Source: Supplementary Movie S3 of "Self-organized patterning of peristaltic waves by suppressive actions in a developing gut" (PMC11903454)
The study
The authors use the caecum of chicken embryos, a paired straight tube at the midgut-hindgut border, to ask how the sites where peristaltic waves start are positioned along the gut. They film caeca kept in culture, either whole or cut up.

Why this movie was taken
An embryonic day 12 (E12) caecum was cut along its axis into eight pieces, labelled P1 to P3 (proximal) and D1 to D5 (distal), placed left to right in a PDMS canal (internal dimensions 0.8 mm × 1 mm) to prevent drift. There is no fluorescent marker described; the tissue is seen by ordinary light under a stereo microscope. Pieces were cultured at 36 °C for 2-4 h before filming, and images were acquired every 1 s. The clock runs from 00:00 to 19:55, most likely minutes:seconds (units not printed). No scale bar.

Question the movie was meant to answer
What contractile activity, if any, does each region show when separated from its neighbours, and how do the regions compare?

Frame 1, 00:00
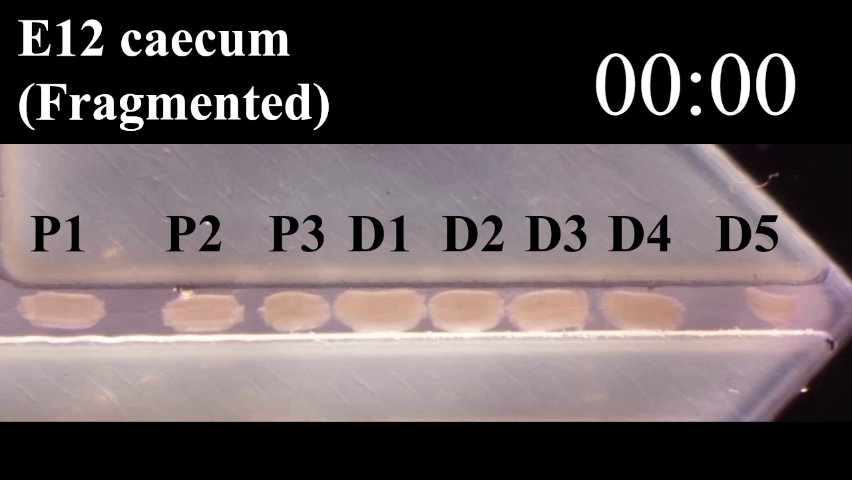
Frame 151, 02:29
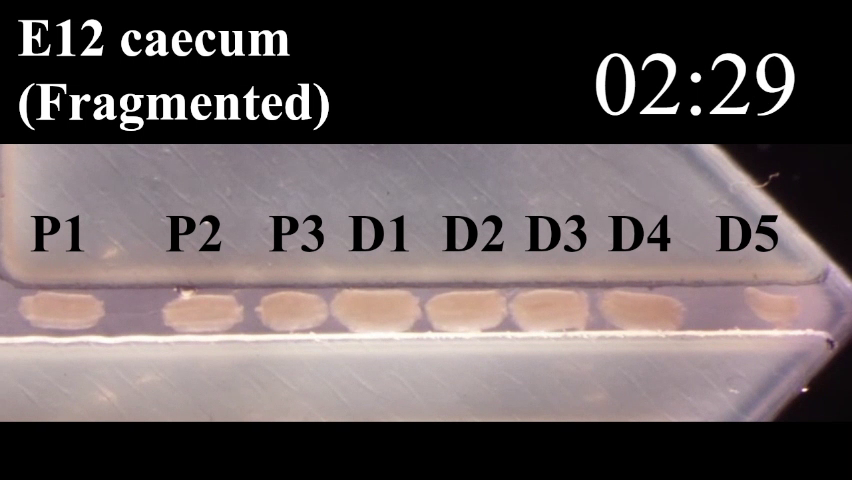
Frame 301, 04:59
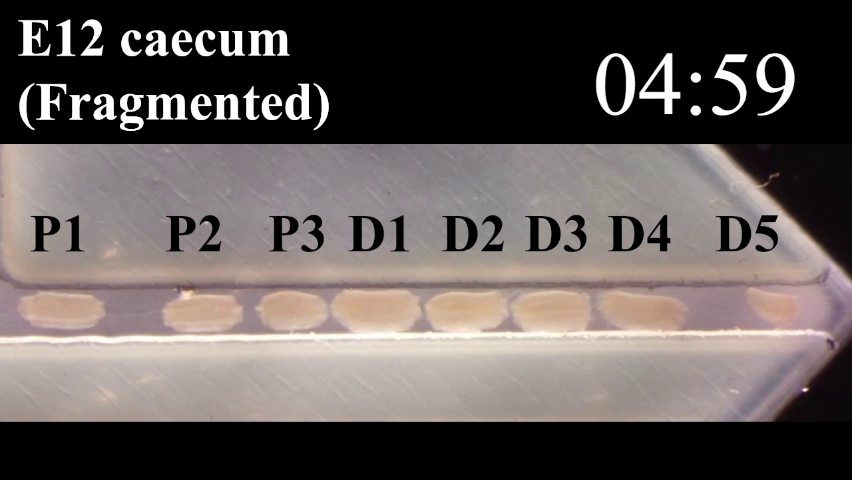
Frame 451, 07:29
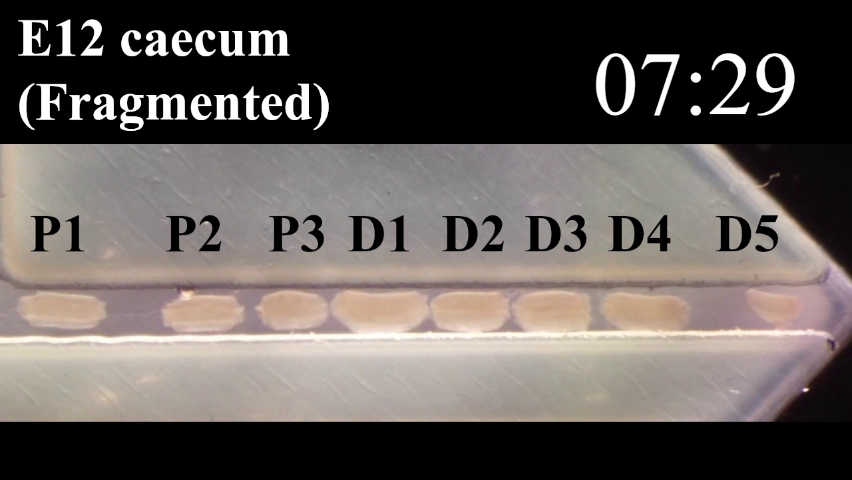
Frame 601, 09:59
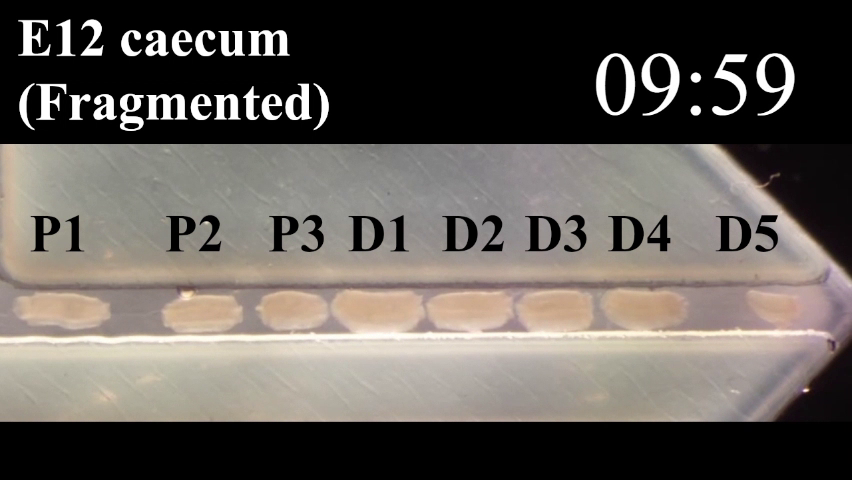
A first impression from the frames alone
Every isolated region keeps a rhythm, and intrinsic rate has a high-low-high profile along the caecum. The timed contractions give typical intervals of about 36 s in P1 and 46 s in P2, 63-68 s in P3 to D3, and 48-50 s in D4 and D5. Pacing ability is therefore widespread, but the ends are faster than the middle. It is established that the fastest oscillator tends to capture slower coupled ones, so an intact caecum with this profile would favour wave origins near the ends, proximal first. That link is an inference from one caecum.

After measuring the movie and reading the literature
Cut caecum pieces beat fastest at the ends
All eight pieces of one cut embryonic chicken caecum keep contracting on their own, fastest at the body-side end, slowest in the middle and somewhat faster again at the tip, as the source paper already measured, drew and explained.

What cannot be tested comes first: this is one cut caecum, no other movie shows a fragment series, and it was not filmed before cutting. So neither the generality of the rate order nor its link to wave origins can be shown from these files.

What is seen is solid. All 8 of 8 isolated pieces contract repeatedly. Median intervals are 37 s in P1, 45 s in P2, 64-68 s in P3 to D3, 54 s in D4 and 50 s in D5, close to the reader's values. Three ways of counting agree that both ends are faster than D1-D3. P3 is slow by two of three; the third, whole-area motion, also picks up pushes from neighbours. D4 is the least certain piece, and P3 is irregular enough that 'rhythm' overstates it; D1 and D2 are only weakly periodic.

Size and crowding are not eliminated. Bigger pieces tend to be slower, not significantly with eight pieces, though small P3 is slow. The closest-packed pieces are the slowest; crowded neighbours do not fire together, but contact could still slow them. 

The reader's inference, that a connected caecum would start its waves near the ends and proximal first, fits 13 of 13 marked origins in the intact E12 movie: nine proximal, four distal, none between. The paper's averages add a limit. Intact D2 and D3 start about as many waves as D5 despite slow isolated rates (Fig. 1C, D), so rate alone does not place distal origins. The mechanism, a fast region capturing slow ones, is the paper's claim from tapping (6 of 6 P2 pieces delayed) and P1 removal, not something visible here.

All of it is already the paper's message. The text cites this movie for rhythms in every fragment, Fig. 1D plots the rates for five caeca, and Fig. 5 draws a high-low-high rhythm with origins at both ends. The paper goes further, showing that fewer or more passing waves speed or slow region D2. This specimen differs in running faster distally, with D4 not among the slowest. Coupled oscillators with a frequency gradient are long known in intestine.

The one possible extra, near-coincident P2 and P3 contractions (13 of 19 within 8 s), fails in tighter windows and under multiple testing.

Conclusion: a real pattern, correctly read, but reported, plotted and explained in the source paper.

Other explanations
1) Piece size sets the rate: area (px) P1 2653, P2 2818, P3 2513, D1 3524, D2 3095, D3 3287, D4 3363, D5 1867; area versus interval rho 0.44, p=0.27, 8 pieces. The sign fits the rival and n=8 has little power, so a contribution is not excluded. Against it as sole cause: P3 is smaller than P1 but much slower. 0.15. 
2) Crowding: P3 to D3 are the closest packed and the slowest; D2 and D3 have no resolvable gap in the median image. This fits the rival. Against it: no excess coincidence for P3-D1, D1-D2 or D2-D3, which rules out locking but not slowing by contact; D4 is close to D3 yet a little faster. 0.15. 
3) Neighbour's motion counted as contraction: does occur (P3 motion energy gives 23 events against 19 by brightness), but cannot produce the order by interior brightness. 0.05. 
4) Cutting injury: the paper finds the origin trend similar before and after separation from the main tract and D1 unchanged after a P3/D1 cut. 0.05. Rivals may act together, so these do not sum with the main explanation.

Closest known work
PMC11903454 (the source, opened): same observation, profile and explanation; what is left is single-specimen detail (irregular middle pieces, D4 somewhat faster). PMC8874353 (opened in passages): wave origins and direction in intact chick caeca, mainly proximal-to-distal unidirectional waves at E12, similar after separation; no cut series in the passages read. PMC9465477 (opened): simulated midgut where origins settle through refractory time without pacemakers; no regional rates. PMC4740389 (opened in passages): coupled-oscillator account of the intestinal frequency gradient, citing Diamant and Bortoff 1969; small intestine, not caecum. PMC12373395 (opened in passages): chick hindgut organoids synchronise after fusion. PMC5775268 and PMC5319669 (search results only): review of entrainment; chick gut motility.

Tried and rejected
Motion energy as sole detector: neighbours leak into P3 and D4. Coupling of all 28 pairs: a circular-shift test flagged P1-P2 and P2-P3; interval shuffling left P1-P2 (20 of 27 at 8 s, p=0.0055) and P2-P3, neither at tighter windows. A faint thread left of P2 shows no pulling in the gap kymograph. Area as cause: rho 0.44, not significant. Late slowing of D2: p=0.15.

